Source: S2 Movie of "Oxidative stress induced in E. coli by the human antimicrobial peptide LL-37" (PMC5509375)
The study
The authors use single-cell, time-lapse fluorescence microscopy to follow live E. coli exposed to antimicrobial peptides, including the human cathelicidin LL-37, in growth conditions with and without oxygen.

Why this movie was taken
It follows one wild-type (MG1655) E. coli cell growing aerobically at 30°C, immobilised on a coverslip in a microfluidic chamber with aerated rich medium. At t = 0 the flow is switched to medium with 4 μM LL-37 (the aerobic minimum inhibitory concentration) and 2.5 μM CellROX Green, and it continues. Left: phase contrast, showing cell shape and length. Right: green fluorescence from oxidised CellROX (CellROX*), a dye that fluoresces when oxidised and bound to double-stranded DNA; in vitro it responds to superoxide and hydroxyl radical but not hydrogen peroxide. No GFP is expressed. Exposures are 50 ms, 12 s per complete imaging cycle. The printed clock, in minutes, runs from -5.0 to 29.8. No scale bar is seen in the frames supplied.

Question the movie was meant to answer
How do the cell's length and its CellROX* fluorescence behave over time, before and after the peptide and dye are added?

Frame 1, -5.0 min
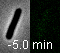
This is a single wild-type E. coli, a Gram-negative rod whose lipopolysaccharide-coated outer membrane, thin peptidoglycan wall and cytoplasmic membrane enclose a crowded cytoplasm and nucleoid. In aerated rich medium, such a cell elongates by inserting new wall along its flanks under turgor. Its respiratory chain passes electrons to oxygen, and a small leak makes superoxide and hydrogen peroxide, which superoxide dismutases, catalases and peroxidases normally hold very low; peroxide meeting free iron can yield hydroxyl radical.

LL-37 is a cationic, amphipathic helix that binds anionic lipopolysaccharide and can go on to breach the membranes. The experiment asks whether its attack halts growth and disturbs this oxidative balance, and in what order. CellROX must enter, be oxidised and bind DNA to shine, so its signal will depend on permeability as well as oxidants.

Five minutes before either compound arrives, the cell looks intact: it is uniformly phase-dark, as expected of dense, retained cytoplasm, with smooth sides and rounded poles. It is about five times longer than wide, so it is probably well into its division cycle, though no constriction is visible. With no dye present, the fluorescence is near noise; any faint excess along the cell would be autofluorescence, probably flavins, and not CellROX*. One frame cannot show growth rate.

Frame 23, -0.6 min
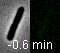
The cell is growing normally, so its synthesis, energy supply and turgor are intact just before the flow switch. It lengthens by roughly 8% in 4.4 minutes while its width stays about the same. The gain builds up gradually across the interval rather than in one jump, as expected if new peptidoglycan is inserted along the side wall, probably by the MreB-guided elongation machinery, while turgor stretches the loosened wall. If growth is exponential, this rate implies a doubling time of about 40 minutes, plausible for aerated rich medium at 30°C, though the estimate is rough over so short a stretch.

The cell stays dense and phase-dark, with no sign of leakage or shrinkage. A very slight waist near midcell may be early constriction, but it is at the limit of resolution.

The faint cell-associated fluorescence shows no sustained rise. This sets the autofluorescence baseline for any later CellROX* signal, but with no dye present it says nothing about the oxidants respiration is making.

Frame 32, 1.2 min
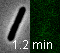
The cell stops elongating within about a minute of the flow switch. It lengthens steadily until about 0.9 minutes, then holds, so it gains only about 2% over this 1.8-minute interval, where its earlier pace would have given about 3%. It stays dense and phase-dark at a nearly steady width, so wall expansion has stopped before any visible shrinkage or leakage. The peptide is probably binding lipopolysaccharide on the outer membrane and beginning to disturb the envelope beneath, but this movie does not label it. In other work at the same dose, growth likewise halted within 2 minutes [PMC6338858].

Green signal starts to climb within 0.2 to 0.6 minutes and levels off by about 0.8 minutes, yet it rises across the surrounding medium as well as over the cell. It most likely comes from weakly fluorescent or partly oxidised CellROX carried in by the flow, so it marks arrival of the new medium rather than an oxidative burst. The slight excess along part of the cell at 1.2 minutes is little above its autofluorescence, and does not yet establish intracellular CellROX*. The growth halt is therefore detectable before the oxidation signal is.

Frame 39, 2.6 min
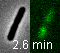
Oxidised CellROX is now building up inside the cell, which had already stopped elongating near 0.9 minutes. Instead of adding the 2 to 3% its earlier pace predicts, the cell slowly shortens by about 1% across this interval. It remains phase-dark and almost unchanged in width, so it has not visibly lost its cytoplasm. LL-37 binding to the envelope has probably halted wall expansion, either directly or by weakening turgor or energy supply; the slight shortening would fit a small fall in turgor.

CellROX* rises above the surrounding medium from about 1.4 to 1.7 minutes, then climbs quickly along the cell. It forms two lobes, one per cell half, with a dim gap at the midcell waist. This fits dye on two segregated nucleoids and supports early constriction, since the waist is slightly narrower than before the switch; one half is brighter, for reasons unclear.

Superoxide or hydroxyl radical made after LL-37 disturbs respiration could drive the rise, but so could faster dye entry or normal oxidants newly reported. The growth halt precedes the detectable CellROX* rise by roughly half a minute. Dye must first enter, be oxidised and accumulate, so an equally early oxidant change could still have gone unseen.

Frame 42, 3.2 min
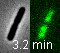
The cell is quickly accumulating oxidised, DNA-bound CellROX while its growth stays arrested. Over these 36 seconds CellROX* brightens at each step in both halves, while the surrounding medium stays dim, so the oxidised dye is building up inside the cell. Because DNA-bound dye probably persists, the signal works more like a running total than a meter of the current oxidant level. A continuing climb therefore means oxidation is outpacing loss, and the brightest region now looks near display saturation, which would understate the rise.

The gap at midcell persists and the lobes sharpen, strengthening the two-nucleoid reading. The brighter lobe has hints of two sub-domains, perhaps a partly replicated chromosome.

Cell length is unchanged within error, making a true growth halt more convincing. The cell shows no shrinkage or visible loss of density, though small leaks could be missed in so dark an image. LL-37 may be disturbing respiration and raising superoxide or hydroxyl radical, but faster dye entry remains possible.

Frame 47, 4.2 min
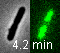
The cell's envelope now shows its first visible deformation while oxidised CellROX keeps accumulating on the DNA. Between 3.6 and 3.8 minutes a small bump appears abruptly on one flank, in the half with the brighter lobe, and it persists to 4.2 minutes. LL-37 may have loosened the envelope there, so that outer membrane blebs outward or turgor pushes through weakened wall. A particle or peptide aggregate stuck to the surface could look the same. The bump follows the onset of the CellROX* rise by about two minutes, so that rise did not need damage visible at this scale, although finer permeabilisation may already have let dye in.

Both lobes brighten, and the dimmer one catches up in appearance partly because the display is now saturated, which also hides the earlier sub-domains. Faint signal in the midcell gap may be dye outside the nucleoids or blur from the bright lobes. Length remains unchanged and the body stays phase-dark, so growth is still arrested without visible shrinkage or bulk cytoplasmic loss.

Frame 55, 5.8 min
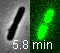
The arrested cell goes on accumulating oxidised, DNA-bound CellROX, so dye entry and oxidation together still outpace loss. Apart from a brief dip near 4.4 minutes, both lobes broaden overall through 5.8 minutes. With their centres saturated, this broadening probably means the dimmer lobe edges are crossing the display limit, and need not mean that the nucleoids are expanding. The midcell gap narrows but persists, as expected if the dye stays mainly on two separated chromosomes.

The waist deepens although the cell has stopped elongating. It is now about three quarters as wide as the cell body, compared with almost nine tenths at the switch, and the body has hardly thinned. The septal machinery may therefore still be pulling in the envelope after side-wall growth has stopped; retreat of cytoplasm from a damaged envelope at midcell could look the same.

The flank bump persists without clear growth, and a faint paler spot beside it, which first flickered into view with the bump, is clearer from 4.8 minutes. Local envelope damage may have thinned or drawn back the cytoplasm there, although an attached particle could produce the same optical effect. Elsewhere the cell stays phase-dark, and its length is unchanged within about 1%, so any membrane injury has not caused visible bulk loss of cytoplasm.

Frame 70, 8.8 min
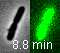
The growth-arrested cell is still accumulating oxidised, DNA-bound CellROX, and the signal now extends across midcell. From 5.8 to 8.2 minutes the two lobes broaden unevenly while a narrow, partly bridged gap remains; by 8.8 minutes they have joined and look wider. Because the lobes are saturated, blur from two brightening nucleoids could fill the gap, as could oxidised dye outside the DNA or nucleoids spreading toward each other. The merger therefore does not show that the chromosomes fused.

The waist goes on narrowing, to about 70% of the cell body's width, while the body keeps its width. Constriction probably continues, or cytoplasm is drawing back from the envelope at the division site, even though length stays within about 1% and side-wall expansion has not resumed. A deeper septum makes the spread of CellROX* across midcell more likely to be blur than dye or DNA crossing.

The body remains largely phase-dark, arguing against bulk loss of cytoplasm. The flank bump looks paler and less solid at 8.8 minutes, while the pale patch beside it is longer. LL-37 may have left a lasting local envelope injury there, though an attached particle remains possible.

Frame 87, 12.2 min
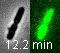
The cell begins to shrink, and then passes from gaining to losing oxidised CellROX. It shortens gradually from about 9.5 minutes and is roughly 4% shorter by 12.2, with half of that loss before 11.6. In other E. coli, shrinkage under LL-37 coincides with escape of periplasmic protein, and was attributed to the peptide reaching and stiffening the peptidoglycan [PMC8880245]; falling turgor is another possibility.

CellROX* keeps climbing until about 11.2 minutes, judged by the unsaturated light around the lobes, then drops abruptly. The fall starts near 11.4 minutes in the half away from the flank bump and near 11.8 in the other. The midcell gap partly reopens, supporting two persistent nucleoids and suggesting that the earlier merger was mostly blur.

The loss begins while the body is still mostly phase-dark, and need not mean lower oxidant production. In a companion movie of another cell, CellROX* began falling within seconds of Sytox Orange reaching the DNA, so the turn here probably marks LL-37 opening the cytoplasmic membrane, although Sytox itself could displace or quench the dye. Oxidised dye may then leak out or be displaced from DNA by entering peptide.

The waist narrows further, and a pale spot appears there from about 11.0 minutes, recurring clearly at 12.2. Cytoplasm may be withdrawing at the septal region.

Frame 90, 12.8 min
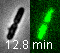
The cell's cytoplasm is now losing density from within while oxidised CellROX signal falls quickly. Pale patches strengthen step by step on both sides of the waist and in the middle of the bump-bearing half, with a fainter one in the other half. The rod outline holds, and the cell shortens steadily by a further 1 to 1.5%. LL-37 has probably breached the cytoplasmic membrane, letting solutes and some protein escape while the peptidoglycan keeps the rod shape. Local withdrawal of cytoplasm or a focus shift could add to the paling, but the bump and cell edges stay sharp. The paling follows the start of CellROX* loss by about a minute, as expected if small molecules pass the injured membrane before much protein does.

CellROX* narrows in both halves and leaves a clear midcell gap, strengthening the two-nucleoid reading. The lobe away from the bump is the dimmer and thinner one; the other is still saturated at its centre. Loss alongside the paling favours dye leakage or displacement from DNA by entering LL-37, though nucleoid compaction could also narrow the lobes. It does not show that oxidant production has stopped.

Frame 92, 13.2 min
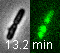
The cell's shrinkage accelerates, probably because LL-37 has opened the cytoplasmic membrane far enough for turgor to collapse and the stretched wall to relax; stiffening of the wall by bound peptide could contribute. It shortens by about 3% between 12.8 and 13.2 minutes, more than 2% of it in the last 12 seconds. Both halves shorten, the bump-bearing half at least as much as the other, so the contraction runs along the whole rod. The pale central patch in the half away from the bump extends toward its pole. The rod outline survives, so the peptidoglycan still holds.

CellROX* falls faster in the half away from the bump: its lobe narrows by 13.0 minutes and is faint toward the pole by 13.2, with a brighter remnant near midcell. The bump-side lobe resolves into two sub-domains as saturation eases, perhaps the DNA masses hinted at around 3.2 minutes, or newly condensed DNA.

Coincident shrinkage, paling and dimming favour permeabilisation with dye escape or displacement from DNA over bleaching alone. Oxidant production cannot be read from this loss.

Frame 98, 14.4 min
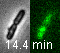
The cell is still losing cytoplasmic density and oxidised CellROX, while its shrinkage slows. It shortens by roughly 2%, mostly by 13.8 minutes, and then more slowly, as expected if turgor is largely gone and the wall is nearing its relaxed size. The separate pale patches merge into a paler core in each half, framed by a dark rim. Escape of proteins and other solutes through LL-37-damaged membranes would explain this, and the surviving rod shows that the peptidoglycan still holds.

CellROX* now drops clearly at the centre of the bump-bearing half too, leaving a brighter remnant near midcell and a weaker one toward the pole. The opposite half is already faint and fades further. That half began losing light slightly earlier even outside the saturated core, so its membrane may have failed a little before the other's, with a partly formed septum limiting exchange. The dark waist between the pale cores fits deep constriction, but does not prove a closed septum. Dye escape or displacement from DNA remains likelier than reduced oxidation alone.

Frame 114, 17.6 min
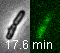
The cell settles into a slow tail of loss, shedding more oxidised CellROX while it goes on shrinking slightly. CellROX* fades unevenly in both halves until neither is saturated, with most of the fall done by about 16 minutes. The bump-bearing half stays brighter throughout, with its near-midcell remnant dimming toward the level of its neighbours.

The flow still supplies dye and LL-37, yet signal is not rebuilding. Any new oxidation is therefore not outpacing dye lost by leakage, displacement from DNA or photobleaching. Respiration may have failed once the cytoplasmic membrane opened, but LL-37 occupying DNA would also keep fresh oxidised dye dark, so the movie cannot choose between them. In other work LL-37 floods permeabilised E. coli and rigidifies the chromosome [PMC6338858], which makes occupied DNA plausible.

Length falls by about 2%, a small but steady decline, fitting a wall close to its relaxed size. The pale core becomes more even in the half away from the bump, probably as soluble protein continues to escape. The rim, waist and bump persist, so the peptidoglycan still holds. The waist narrows no further, growth does not resume, and the cell shows no sign of recovery.

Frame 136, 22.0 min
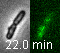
The permeabilised cell has reached a near-steady state, with neither further collapse nor recovery over 4.4 minutes. CellROX* flickers between frames but shows no sustained change, so the loss that followed membrane failure has ended. The bump-bearing half stays brighter, and the midcell dip remains. The residual signal is probably oxidised dye still held on the two nucleoids, either as a stable remnant or with slow loss balanced by new dye entry and oxidation.

The plateau weakens photobleaching as the main cause of the earlier rapid fall, since imaging presumably continued at the same rate, although dye replenishment could mask bleaching. Leakage or displacement by LL-37 remains more likely.

Length changes by less than about 1%, fitting a wall already relaxed after turgor loss. The pale cores, dark rim, waist and bump persist: peptidoglycan still holds the rod, with no resumed growth or division.

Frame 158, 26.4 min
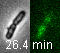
The permeabilised cell remains in its near-steady state, with length unchanged within error from 22.0 to 26.4 minutes and no sign of renewed growth or division. CellROX* fluctuates without a lasting trend, staying brighter in the bump-bearing half and weak at midcell. About nine minutes of plateau under continued dye and LL-37 flow fit a DNA-held remnant, or slow dye entry and oxidation balanced by loss; neither reveals whether respiration still makes oxidants.

The emptied interior is equally stable. The pale patch near the bump-side pole looks dimmer in some frames after about 24.2 minutes, but its density shows no lasting change, so the remaining cytoplasm is not visibly redistributing or aggregating there. The pale cores in both halves and the area beside the bump also keep their density, which suggests that whatever could escape has largely done so. The bump looks more pointed at 26.4 minutes, which does not settle whether it is a bleb or an attached particle. The rod and waist persist, so peptidoglycan still holds the cell's shape.

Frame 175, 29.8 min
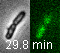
The cell ends the movie as a permeabilised rod in near-steady state, with no recovery after almost 30 minutes of LL-37. CellROX* looks stronger at 28.6 and 29.8 minutes but weaker between them, so the difference is within flicker and does not establish renewed oxidation. Signal still lies in two lobes, stronger on the bump side, as expected for dye held on two nucleoids. Length drifts down by a little under 1%, and the pale cores and dark rim look the same. The bump looks blunter but stays unidentified.

Overall, elongation stopped about 0.9 minutes after the switch, roughly half a minute before CellROX* could be detected rising, while the waist kept narrowing for about eleven minutes more. Shrinkage began near 9.5 minutes and rapid dye loss near 11.4, so CellROX* accumulated for about ten minutes first. Early oxidation, probably with limited dye entry, therefore preceded gross membrane failure. The peptidoglycan still holds the rod, the waist has not gone on to separate two daughters, and viability was not tested.

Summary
E. coli grows by inserting wall under turgor while its membranes sustain respiration and keep the cytoplasm in; LL-37 attacks this envelope. The cell elongated steadily from -5.0 min, then stopped near 0.9 min after the switch. CellROX\* appeared inside from about 1.4 to 1.7 min and climbed in two lobes, probably two segregated nucleoids, until about 11.2 min. The body stayed phase-dark, so oxidised dye accumulated before any visible bulk loss of cytoplasm. The midcell waist kept narrowing, from nearly nine tenths to about six tenths of the body's width by 12.4 min. A flank bump appeared near 3.8 min.

The cell shortened from about 9.5 min, CellROX\* fell abruptly from about 11.4 min, and the core paled from about 12.2 min. LL-37 had probably breached the cytoplasmic membrane, releasing solutes and turgor, while oxidised dye leaked or was displaced from DNA. The surviving rod shows that peptidoglycan held. CellROX\* levelled off by about 16 to 17.6 min, while the cell went on shrinking very slowly. Neither elongation nor separation of daughters followed by 29.8 min.

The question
The movie answers clearly for the pattern in this one cell, but only partly for amounts. Before the switch, length rose by about 8% in 4.4 min and CellROX\* was absent, necessarily, since no dye was present. Afterwards, length peaked near 0.9 min, slipped by about 2% by 3 min, held until about 9.5 min, then fell by about 10% by 14.4 min, ending roughly 15% below the peak and 5% below its starting length. CellROX\* rose from about 1.5 min, peaked near 11.2 min, fell rapidly by 14.4 min, and persisted weakly. Saturation hides the true peak. The growth halt is detectable about half a minute before CellROX\*, although dye must accumulate before it can be seen. Without a dye-only control, entry and oxidation cannot be separated.

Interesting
1. The waist keeps narrowing for minutes after elongation stops, and the half away from the bump starts losing CellROX\* about 0.4 min before the other, although both halves shorten equally, by about 10%. Septal growth may outlast side-wall growth, and a septum may separate two cytoplasms that fail independently. Confidence is moderate for the narrowing and low for the cause, since retreating cytoplasm could mimic constriction. A septal wall label, and cytoplasmic GFP photobleached across midcell, would test this.

2. CellROX\* falls as the cell shrinks and pales, and is not rebuilt despite continuing dye. In a companion movie, CellROX\* rose for about ten minutes before Sytox Orange entered another cell, and fell within seconds of that entry, so the fall here probably marks opening of the cytoplasmic membrane; its mechanism is not shown. LL-37 may displace dye from DNA, dye may leak, or oxidation may stop. Labelled LL-37 and in vitro displacement from DNA would help separate these; adding oxidant late would test whether dye can still respond.

3. A bump appears abruptly near 3.8 min and persists, with paling beside it. It could be an outer-membrane bleb, a weak wall site or an attached particle; confidence in damage is low. Membrane dye, periplasmic GFP and electron microscopy across many cells, with untreated controls, could distinguish these.

